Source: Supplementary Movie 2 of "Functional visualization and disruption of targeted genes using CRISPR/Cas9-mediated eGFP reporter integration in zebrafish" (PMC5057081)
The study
The authors use CRISPR/Cas9 to insert a reporter (Mbait site, hsp70 promoter, eGFP) into chosen zebrafish genes, pax2a and the uncharacterized gene epdr1, and examine fish carrying the insertion in one or both copies of the gene.

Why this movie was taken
It is one of three behavioural recordings of embryos at 2 days post-fertilization: wild-type, heterozygous and homozygous Tg[epdr1-hs:eGFP]. This file is probably the heterozygote; no genotype is printed in the frames. The embryo was mounted in 1.2% low melting point agarose under E3 medium, with the head and tail cut free of the agarose. A touch was delivered to the head with a needle. Single panel, ordinary colour view through a stereo microscope; no fluorescence is shown and no colour reports a marker. Recorded at 12.5 frames per second; 63 frames, no clock printed. Scale bar 1 mm.

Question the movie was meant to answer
How does an embryo of this genotype behave before, during and after a touch to the head?

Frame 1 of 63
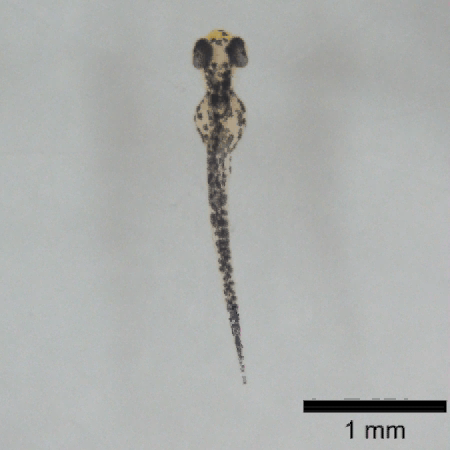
The embryo is a 2-day-old zebrafish seen from its back, and the experiment is about to probe the reflex that turns a touch on the head into a fast body bend. From other work at this age, trigeminal sensory neurons innervate the head skin and excite hindbrain reticulospinal neurons, including the Mauthner cells. Their crossed axons drive motor neurons on the opposite side of the spinal cord, so the segmental muscle there contracts within milliseconds and bends the body away from the touch. Spinal circuits can then alternate the two sides to produce swimming.

The fish is probably a heterozygote with a reporter inserted in one epdr1 copy, so the test asks whether the remaining copy supports this pathway. Agarose holds the trunk while the head and tail are free, making the tail the readout of motor output.

The embryo now appears to be at rest, before the stimulus: no needle touches the head, and the tail lies extended with only a slight curve and no sign of a strong one-sided contraction. That curve could be resting posture or mounting. Paired pigmented eyes, melanophores along the back and a yolk bulging on both sides fit the stated age, with no gross body malformation visible.

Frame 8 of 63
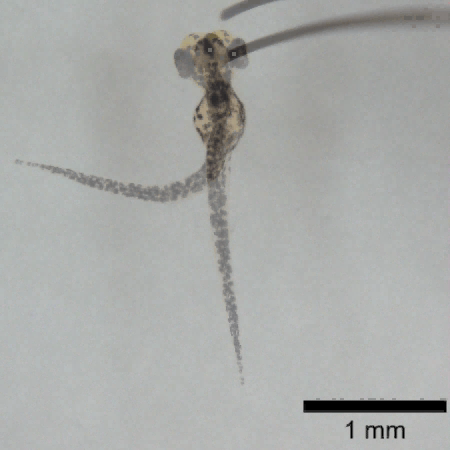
The embryo has fired the touch response: muscle on the left side of the trunk and tail contracts together, throwing the tail into a large bend of roughly 90° or more, away from the needle at the right side of the head. The head also turns left, though the needle may be pushing it. Frame 8 blends two moments, so the straight and bent tails belong to the same fish before and during the response.

The tail stayed still while the needle waited just ahead of the snout, so contact, rather than the needle's approach, probably triggered the bend. It appears within about one frame interval (80 ms), as expected if right trigeminal neurons excite right hindbrain cells whose crossed axons drive left motor neurons, the pathway described for head touch (PMC4904276). A whole beat fits into 80 ms, so this may not be the very first bend, and the timing cannot distinguish Mauthner cells from other reticulospinal neurons. Sensory-to-muscle signalling evidently works in this probable heterozygote; whether alternating swimming follows is not yet shown.

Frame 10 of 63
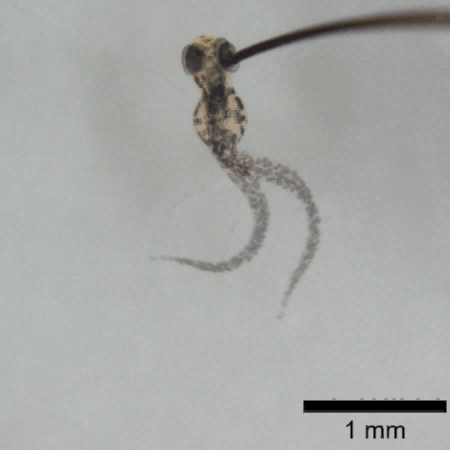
The spinal circuits have switched sides: after the left bend, muscle on the right of the trunk pulls the tail base to the right while the rest of the tail still curves left, making an S. Each frame overlays two successive moments, and the shared postures give the order in which they were sampled: left bend, S shape, then a sharper rightward bend at the base with the distal tail still turned the other way. Within one moment, an S means that anterior and posterior segments are at different phases of the beat, as when contraction travels along the body, although water drag on the tail may produce much of the lag.

In other work, commissural inhibitory neurons silence one side while excitatory interneurons drive motor neurons on the other. The movie now supports such two-sided output in this probable heterozygote, which the first bend alone could not. Larvae only a day or so older beat their tails at 20 to 40 Hz (PMC7029186), so two or three beats could pass between samples 80 ms apart; neither beat rate nor the path from one posture to the next can be read. The needle still rests beside the right eye, so continued touch may be prolonging the drive.

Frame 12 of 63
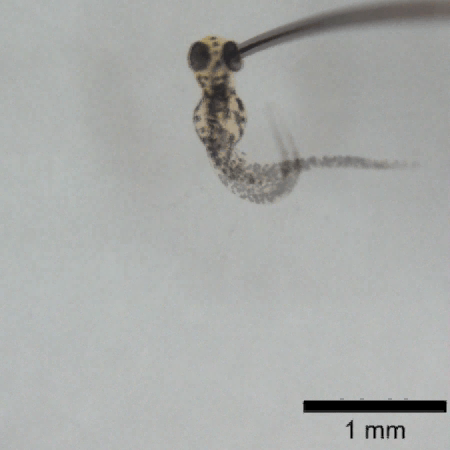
The right trunk and tail muscle now dominates along much of the tail's length, holding it in strong rightward bends. The S posture gives way to a tail held straight out at about a right angle to the body, and then to one curled into a deep U with its tip pointing toward the head. The base is bent right in all three postures while the distal tail is curved left, then straight, then right. That series looks like right-sided contraction spreading from the tail base into posterior segments, but at the beat rates known from slightly older larvae each posture could come from a different beat, so the series does not show a wave by itself.

In the U, the distal tail is smeared while the trunk is sharp, so the tail is probably still sweeping fast within the exposure. The needle is shifting but its tip remains by the right eye, so renewed touch could also be driving the muscle. The probable heterozygote can bend strongly to both sides.

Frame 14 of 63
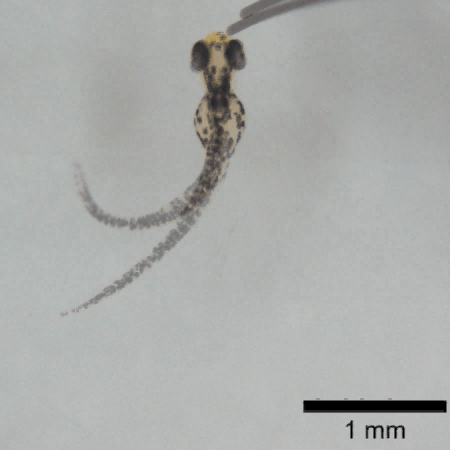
The motor circuits have switched sides again: left trunk and tail muscle pulls the tail from the deep rightward U into a broad left bend with its tip curled forward, and the bend then opens into a shallower left curve. With left, right and left bends now seen in sequence, the alternation suspected earlier is well supported in this probable heterozygote, although unsampled beats could lie between these postures.

By the time of the second left bend, the needle has left the eye and lies just ahead of the snout, and it is farther away as the curve opens. This weakens the idea that continued pressure drives each bend. Hindbrain and spinal circuits probably sustain the beating after a brief input, although a brush during withdrawal remains possible.

The smeared tip of the left bend and the clearer melanophores along the shallower tail suggest slowing. The left muscle may be relaxing as the response fades, or the tail may be starting another sweep rightward.

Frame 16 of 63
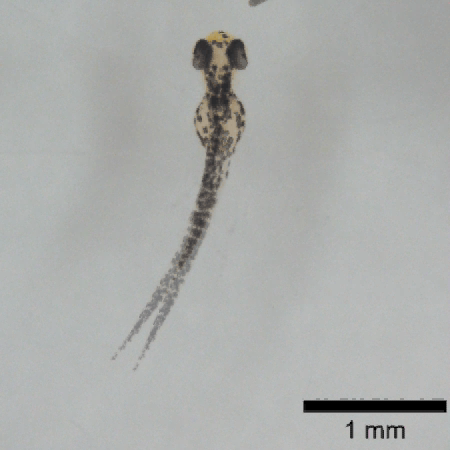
The swimming burst is dying out, and the left-sided muscle is probably relaxing rather than handing over to the right. The tail unbends in one direction only, and the tip's successive steps shrink from roughly 1 mm to about 0.5 mm and then 0.2 mm, without crossing the midline. This decelerating return favours the fading response suggested in the last note over a new rightward sweep, which should speed up and form a bend at the tail base.

Motor neuron firing has probably stopped or fallen sharply. In skeletal muscle generally, calcium is then pumped back into the sarcoplasmic reticulum and tension falls; here the stiff notochord and elastic tissues probably straighten the body against water drag. Weak right-sided contraction could still contribute.

The active phase in this probable heterozygote lasted only about half a second. It ends as the needle withdraws, so the movie cannot say whether the circuits stopped by themselves or because touch ended.

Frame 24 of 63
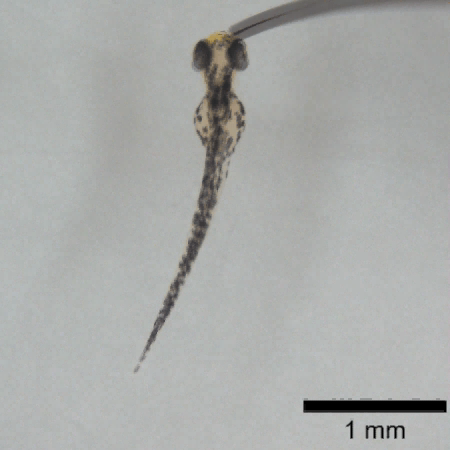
The motor circuits have fallen quiet, and the embryo rests while a second touch is delivered. From frame 17 to 23, about half a second, the tail holds the same shallow left curve, confirming that the burst ended rather than paused between beats. A posture this steady is probably set by the notochord, passive tissues and mounting, although weak, steady left-sided muscle tone cannot be excluded.

The needle comes back toward the right front of the snout without setting off a bend, which again suggests that contact, not the sight or water flow of its approach, is what excites the reflex. By frame 24 it appears to touch the skin there, where trigeminal endings should be stimulated again. The melanophores now smear lengthwise from head to tail with no new curvature, so the needle is probably nudging the body backward; no motor response is visible yet. This probable heterozygote's readiness to fire again remains to be seen.

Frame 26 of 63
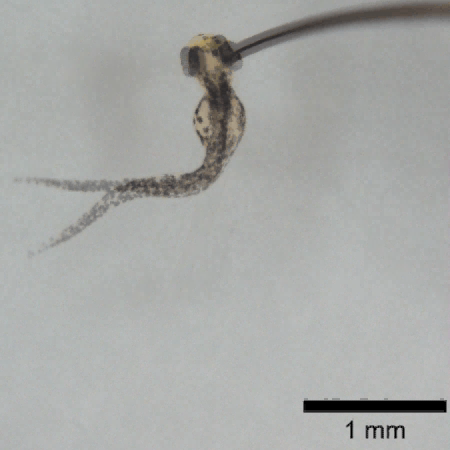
The embryo has fired the touch reflex a second time. Left trunk and tail muscle again contracts, swinging the tail base to about a right angle away from the needle at the right side of the head. The bend appears within one or two frame intervals of the apparent contact, and about 1.4 s after the first response. The sensory neurons, hindbrain cells and muscle of this probable heterozygote have therefore recovered enough to respond again, with no obvious failure. The repeated direction fits crossed excitation from the touched side.

The base bends first while the tip trails backward; the base then stays nearly fixed as the tip swings forward about another 0.5 mm. Water drag on the thin tail probably causes much of this lag, with a head-to-tail delay in contraction possibly adding to it. A full beat could still be hidden between these similar postures. The needle now reaches the right eye as the head turns left, so its push may contribute to the turn. No counter-bend is visible yet.

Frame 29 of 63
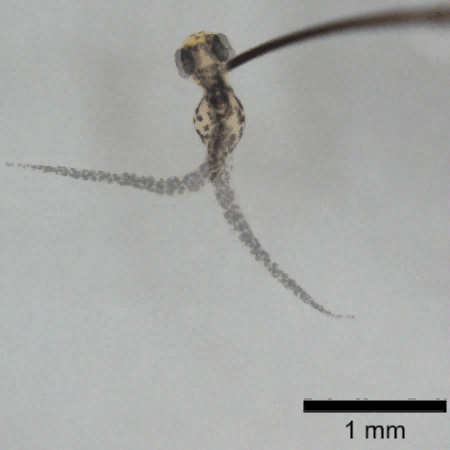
The spinal circuits have switched sides again, so the second touch, like the first, produces alternating bends rather than a single flick. From the left bend, where the tail base stays leftward and the distal tail curls backward, right-sided muscle carries the whole tail across the midline into a moderate rightward curve. Left-sided muscle then throws it back to about a right angle, moving the tip more than 2.5 mm within roughly one frame interval. Both sides of this probable heterozygote can thus be recruited strongly for a second time.

The backward curl could mark right-sided contraction reaching the distal tail, or water drag on the tip during another leftward sweep; a hidden beat would look similar. The rightward bend is shallower than the earlier U, but the camera may have missed its peak, so this is not evidence of fatigue. The needle now rests just behind the right eye, so continued touch could be sustaining hindbrain drive, and its push may add to the head's movement.

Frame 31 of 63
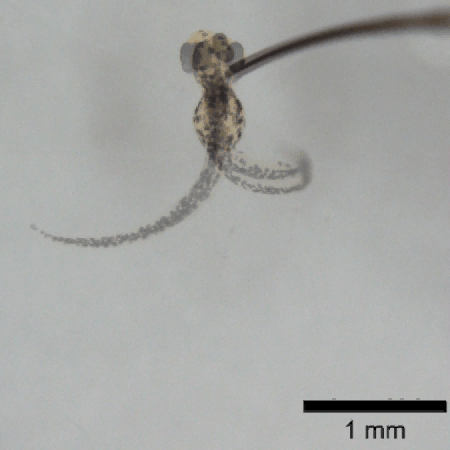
The spinal circuits keep alternating through the second response: right-sided muscle throws the tail from the left right-angle bend into a deep rightward bend, then left-sided muscle sweeps it back into a broad left curve with its tip curling forward. The right bend is now much sharper than the one before it, which argues against fatigue on that side. Its visible part reaches only about 0.6 mm from the trunk before blurring as it turns headward, so the distal tail is probably still sweeping fast or leaving the focal plane. The two separated rows of melanophores there may mean the tail has rolled, exposing its dorsal and ventral stripes.

The head swings right with the tail, toward the needle, then left again. Muscle or recoil from the tail must therefore move it, rather than the needle's push alone. Because the needle stays behind the right eye, continued touch may still sustain the drive. This probable heterozygote can produce repeated, strong, two-sided bending.

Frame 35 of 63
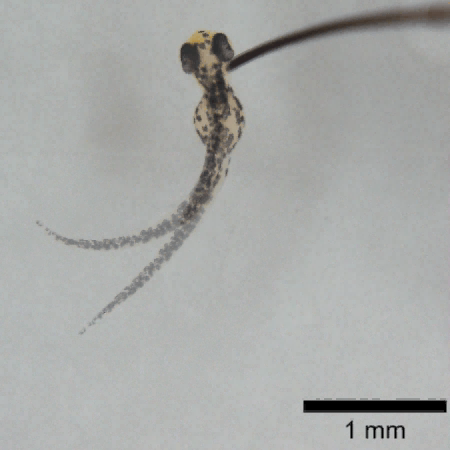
The spinal circuits complete at least one more cycle of alternation, and then the second swimming burst appears to fade. From the broad left curve, right-sided muscle curls the tail into a deep hook with its tip turned back toward the body. Left-sided muscle then carries it across the midline, where the distal tail smears from fast movement, rolling or both, and on into another broad left curve.

That curve then opens into a shallower one, with the tip swinging back about 0.8 mm and the melanophores sharply resolved. This resembles the end of the first burst, so motor neuron firing is probably falling and left-sided muscle relaxing, although an early rightward sweep could look the same.

The needle still lies against or very near the head behind the right eye. If the burst is ending, withdrawal is not needed to stop it; sensory adaptation or self-termination by hindbrain and spinal circuits could explain that. In this probable heterozygote, activity has lasted about 0.8 s, longer than the first response, perhaps because of longer contact.

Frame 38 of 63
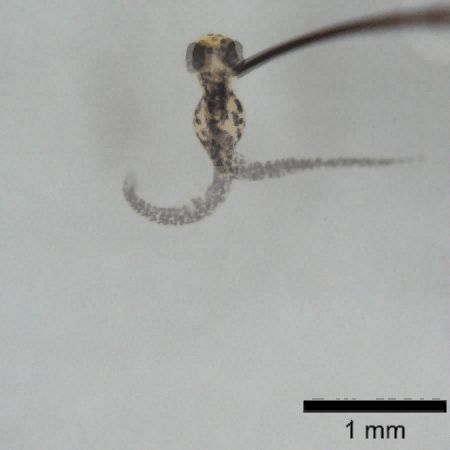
The motor circuits fire again rather than falling quiet, so the fade suggested in the last note was at most a brief lull. From the shallow left curve, left trunk and tail muscle re-contracts, taking the tip outward by about 0.7 mm and then by about 0.8 mm forward and in toward the trunk, into a tight curl. Right-sided muscle then takes over: within about one frame interval, the tail base bends sharply and the tail stands out at about a right angle to the right, a posture also seen in the first response.

The needle shifts slightly backward along the skin behind the right eye as the leftward bend returns, so trigeminal endings there may have been re-excited. Bending away from that side first fits a fresh touch response, but continued drive with unsampled beats could look the same. The head swings right with the tail, toward the needle, again pointing to muscle or recoil. Repeated activation has not visibly exhausted either side in this probable heterozygote.

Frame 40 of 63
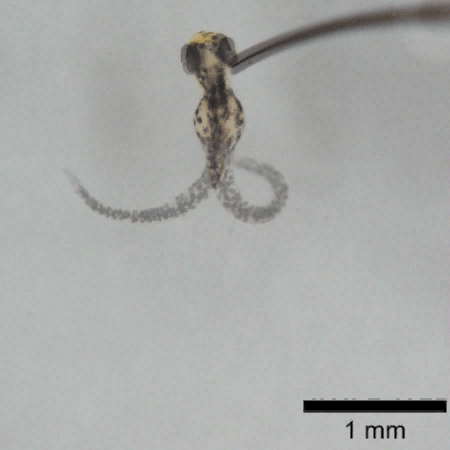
The spinal circuits keep driving both sides: a strong rightward bend changes shape, and the tail is then thrown to the left. The sharp bend at the tail base gives way to a deep hook, in which the base points more toward the rear while curvature concentrates farther down and the tip curls back toward the trunk. This could be right-sided contraction passing from anterior to posterior segments as the anterior muscle relaxes, but a whole beat can fit between the two postures, so they may belong to different bends. Left-sided muscle then throws the tail across the midline into a broad left curve.

The sampled order of right angle, hook and left curve resembles part of the first response. Here it comes more than a second into the burst rather than just after contact, and with sparse sampling the match may be chance, so it is weak evidence for a fixed motor pattern. The head turns left with the tail. The needle tip shifts slightly forward beside the right eye, so its push, or fresh skin stimulation, may contribute. Activity in this probable heterozygote has now lasted about 1.2 s since the second response began. The left curve is broader than the previous left curl, but that alone does not show fading.

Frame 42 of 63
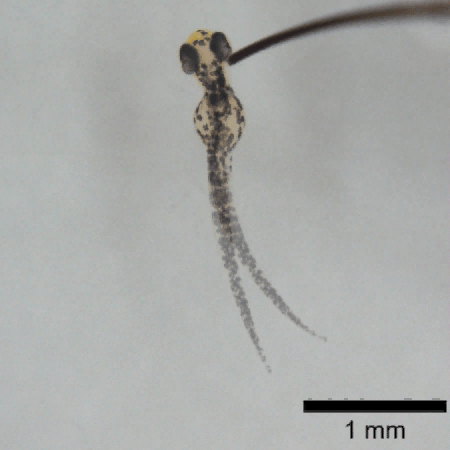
The spinal circuits switch sides once more, and the output then seems to weaken. From the broad left curve, right-sided muscle carries the tail across the midline into a moderate rightward bend, moving the tip about 2 mm. That bend then opens, with the tip drifting back only about 0.4 mm. No deep hook or right angle appears, and the melanophores stay sharply resolved along the tail, so motor neuron firing is probably falling and right-sided muscle relaxing as elastic tissues straighten the body.

The earlier fade was followed by renewed bending, so this could be another lull, the start of a slow leftward sweep, or a stronger beat missed between frames. The needle remains against or very near the skin behind the right eye. The head stays turned left although the tail lies right, so the needle probably holds it there, with left-sided anterior muscle a possible contributor. In this probable heterozygote, continued contact evidently does not force uniformly strong bending; the drive may be adapting.

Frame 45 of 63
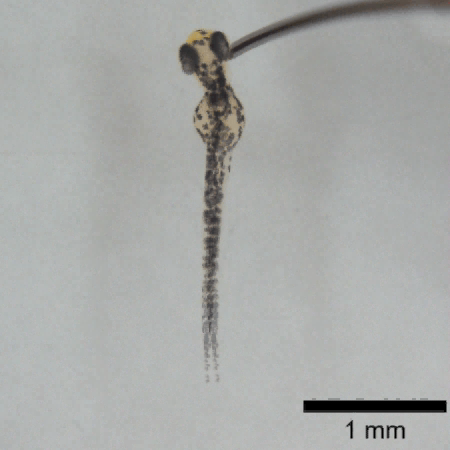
The second swimming burst is now dying out, as the last note suspected. The tail unbends steadily from the right toward the body axis, and the tip's successive steps shrink from about 0.45 mm to 0.23, 0.14 and then 0.07 mm, without a new bend at the tail base. A slow leftward sweep driven by muscle should speed up, so this decay better fits relaxed muscle, with the notochord and elastic tissues straightening the body against water drag. Weak left-sided contraction cannot be excluded.

The needle stays against or very near the skin behind the right eye, and its slight forward shift triggers no bend. Strong output in this probable heterozygote therefore fades without clear withdrawal, probably through sensory adaptation or self-termination in hindbrain and spinal circuits. The tail now lies nearly straight and is still creeping left, well short of the earlier shallow left curve. That curve was therefore probably not the body's only resting shape; left-sided tone or incomplete recoil may have contributed to it. The head remains turned left, probably held by the needle.

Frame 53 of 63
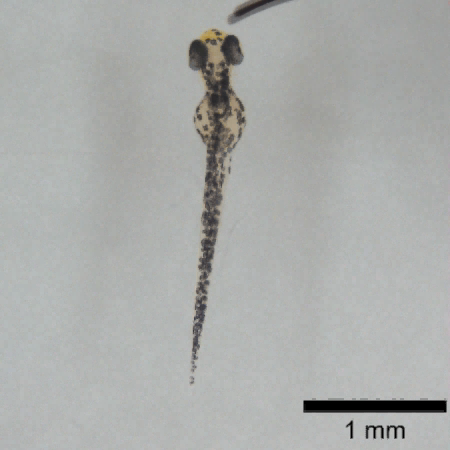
The motor circuits have fallen quiet, and the second burst has clearly ended: the tail's leftward creep, already slowing before the needle leaves, dies away about 0.1 mm farther left. The tail then holds a slight leftward lean for about the last 0.4 s, with no new bend. Its smooth decay continues across the withdrawal, as expected of passive recoil rather than a reaction to losing contact.

Within about two frame intervals of withdrawal, the head begins to swing back from its left turn, which supports the idea that the needle was holding it there. It recovers only about half of its sideways displacement, then creeps slightly farther, and still points a few degrees left of its original line. Elastic recoil of the notochord and neck tissues probably drives the return; the mounting, a viscoelastic lag in the tissues or weak left-sided tone could explain why it is incomplete. Losing contact did not visibly trigger another bend in this probable heterozygote.

The needle now returns to roughly 0.1 mm from the right front of the snout without evoking movement, again fitting a reflex that needs contact. The embryo is at rest before a possible third touch.

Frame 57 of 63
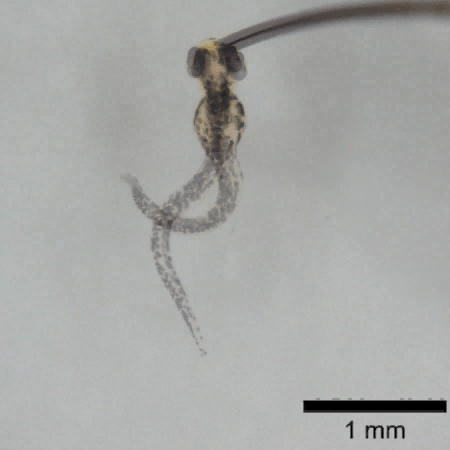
The embryo fires the touch reflex a third time, about 2.5 s after the second response began, so the pathway has recovered again. The tail stays still while the needle waits. The needle then meets the right front of the head, nudging it slightly backward, and left trunk and tail muscle bends the tail within about one frame interval.

The bend starts near the tail base while the tip is still almost where it rested, so the response has probably been caught at its onset, with water drag holding the thin tip back. This is the clearest sign that the first contraction is on the left, away from the touched side, as crossed excitation of left motor neurons would give. The bends first seen after the other two touches were also leftward.

In the next sampled posture, the tip has swept about 1.4 mm forward into a left hook, while the base lies slightly right. The hook could be left-sided contraction reaching posterior segments as right-sided muscle begins a counter-bend, but it could equally belong to a later beat. In this probable heterozygote, the reflex starts reliably with no obvious fatigue; whether full alternation follows this touch is not yet visible.

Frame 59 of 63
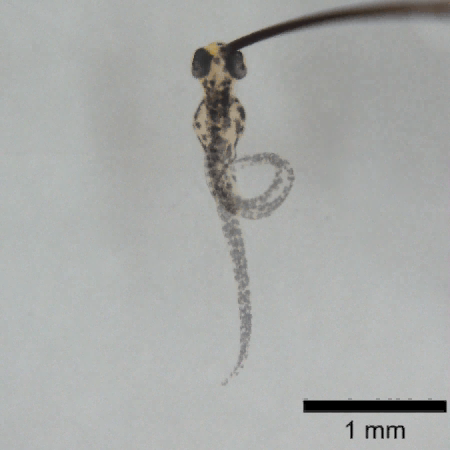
The spinal circuits have switched sides, so the third touch also produces bends to both sides. After the left hook, right-sided muscle carries the tail across the midline into a closed loop, its tip curled back to the trunk. The base points rearward while curvature lies farther down, as it would if a rightward bend had moved down the tail, but the earlier stages of this bend were not sampled. The loop resembles the deep right bends after the first two touches, so this probable heterozygote again recruits right-sided muscle strongly.

Within about one frame interval, the tail uncurls to lie nearly straight behind the body, with its tip hooked left. Left-sided contraction probably opens the loop, although relaxation and elastic recoil could help. The left-hooked tip may mean left-sided contraction has reached the distal segments, or that water drag is holding the tip back during a rightward sweep after an unsampled beat. One straight posture cannot show that the burst is ending, and the needle still touches or nearly touches the right front of the head.

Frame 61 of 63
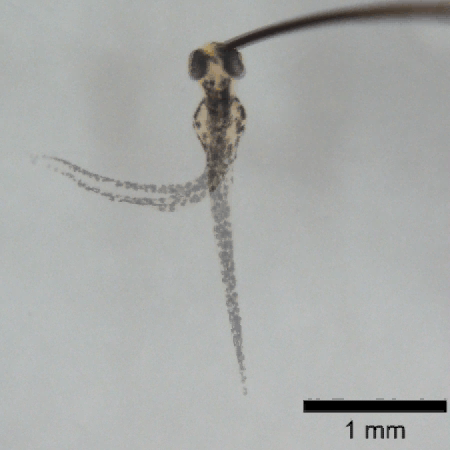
The motor circuits have not finished with the third touch: after a near-pause, left trunk and tail muscle contracts strongly again. The tail first stays close to the body axis, with its left-hooked tip straightening and moving only about 0.2 mm. Within about one frame interval, it then stands out at about a right angle to the left, with its tip more than 2 mm away and turned slightly headward.

The sharply resolved melanophores along both straight tails suggest a brief lull, but a full beat could have passed between them, so the cause of the earlier tip hook remains open. The bend is sharpest at the tail base, as expected if anterior segments contract strongly. The two separated melanophore rows again suggest that the tail has rolled.

The needle still lies at or very near the right front of the head, so renewed skin stimulation or persistent hindbrain drive could explain this bend. With left, right and left bends now seen after all three touches, this probable heterozygote repeatedly produces alternating output without obvious fatigue.

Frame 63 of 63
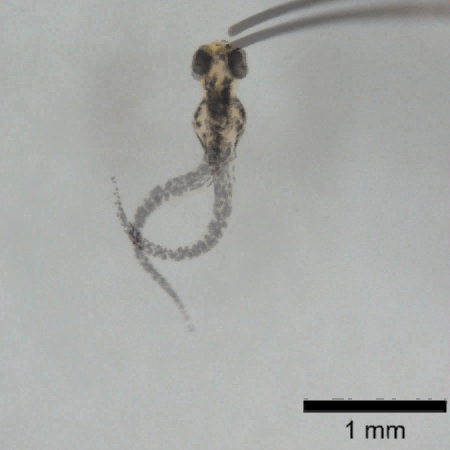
The motor circuits are still driving left-sided bending when the recording ends. From the right-angle bend, the tail base stays leftward while the distal tail swings back and curves right, moving the tip about 1.6 mm. The tail is then seen in a left hook, with its base pointing rearward and its tip headward. The same pair of postures, left base with trailing tip and then left hook, followed the third touch, so these shapes recur within the burst. They would fit left curvature moving tailward, but hidden beats between samples mean that a travelling wave is not shown. The rightward curve of the distal tail could be distal right-sided contraction, or drag during a new left sweep.

The needle leaves the snout by about 0.1 mm around the left hook, too late to explain the earlier bends, and the movie stops before this burst fades.

Across three touches, this probable heterozygote rests between bursts and responds with strong, repeated bends to both sides. One epdr1 insertion, if that is the genotype, therefore leaves the pathway working, but detecting subtler deficits would need wild-type comparison, more fish and faster imaging.

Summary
Touch on the head of a young zebrafish is known from other work to excite trigeminal sensory neurons, then hindbrain reticulospinal neurons whose crossed axons drive motor neurons on the opposite side (PMC4904276); spinal circuits then alternate the two sides. The movie shows only the movements; the neural steps are inferred.

The embryo rests until about 0.5 s. At about 0.56 s, a touch on the right of the head evokes a large left bend, followed by a deep right bend and another left bend. This burst fades by 1.2 s, and the tail then holds still. A second contact, at about 1.8 s, starts a longer burst by 2.0 s, with repeated left-right bends, a brief lull near 2.7 s, renewed bending and decay from about 3.3 to 3.5 s. After needle withdrawal, the head returns only part of the way to the body axis and the embryo rests. A third touch, at about 4.4 s, evokes left, right and left bends that continue when recording ends, near 5.0 s.

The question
The movie answers it partly. Before touch, this embryo rests and ignores the waiting needle (frames 1–7 and 17–23). During touch, the first bend seen is always away from the contacted right side (frames 8, 25–26 and 56–57), and in the third response it is caught almost at its onset; bends to both sides follow (frames 10–14, 29–42 and 59–63). Afterward, it returns to rest (frames 16–23 and 45–53), although the third recovery is not recorded. The response is therefore repeatable and two-sided. The companion wild-type and homozygous recordings also contain bends to both sides, so no gross loss stands out, but the contacts differ between films. The heterozygous genotype is only probable, one fish cannot represent a genotype, and 80 ms sampling with blended frames hides latency and beat rate. The movie cannot show whether the epdr1 insertion changes behaviour.

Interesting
1. The second burst faded while the needle stayed against or near the head (frames 42–45), after an earlier lull and renewed bending (frames 35–38). Sensory adaptation or central self-termination could explain this. The fading is clear, but its cause is uncertain. Force-controlled brief and sustained touches, with trigeminal calcium imaging and motor nerve recording, could separate the two.

2. The resting posture differed each time: the tail leaned right in frame 1, curved left after the first burst (frames 17–23) and settled with only a slight left lean after the second (frames 48–54), when the head also stayed a few degrees left. The differences are clear. They may reflect residual muscle tone, passive mechanics or mounting. Muscle recordings, and passive bending of the body under neuromuscular block, could test this.

3. Successive postures often show curvature first at the tail base and then farther down (frames 10–12, 38–40 and 63). This looks like a travelling contraction wave, but larvae slightly older beat at 20 to 40 Hz (PMC7029186), so two or three beats could pass between samples and the apparent order may be an illusion of sparse sampling. Confidence is low. High-speed imaging with multi-segment motor recordings, including paralysed fish, would test it.

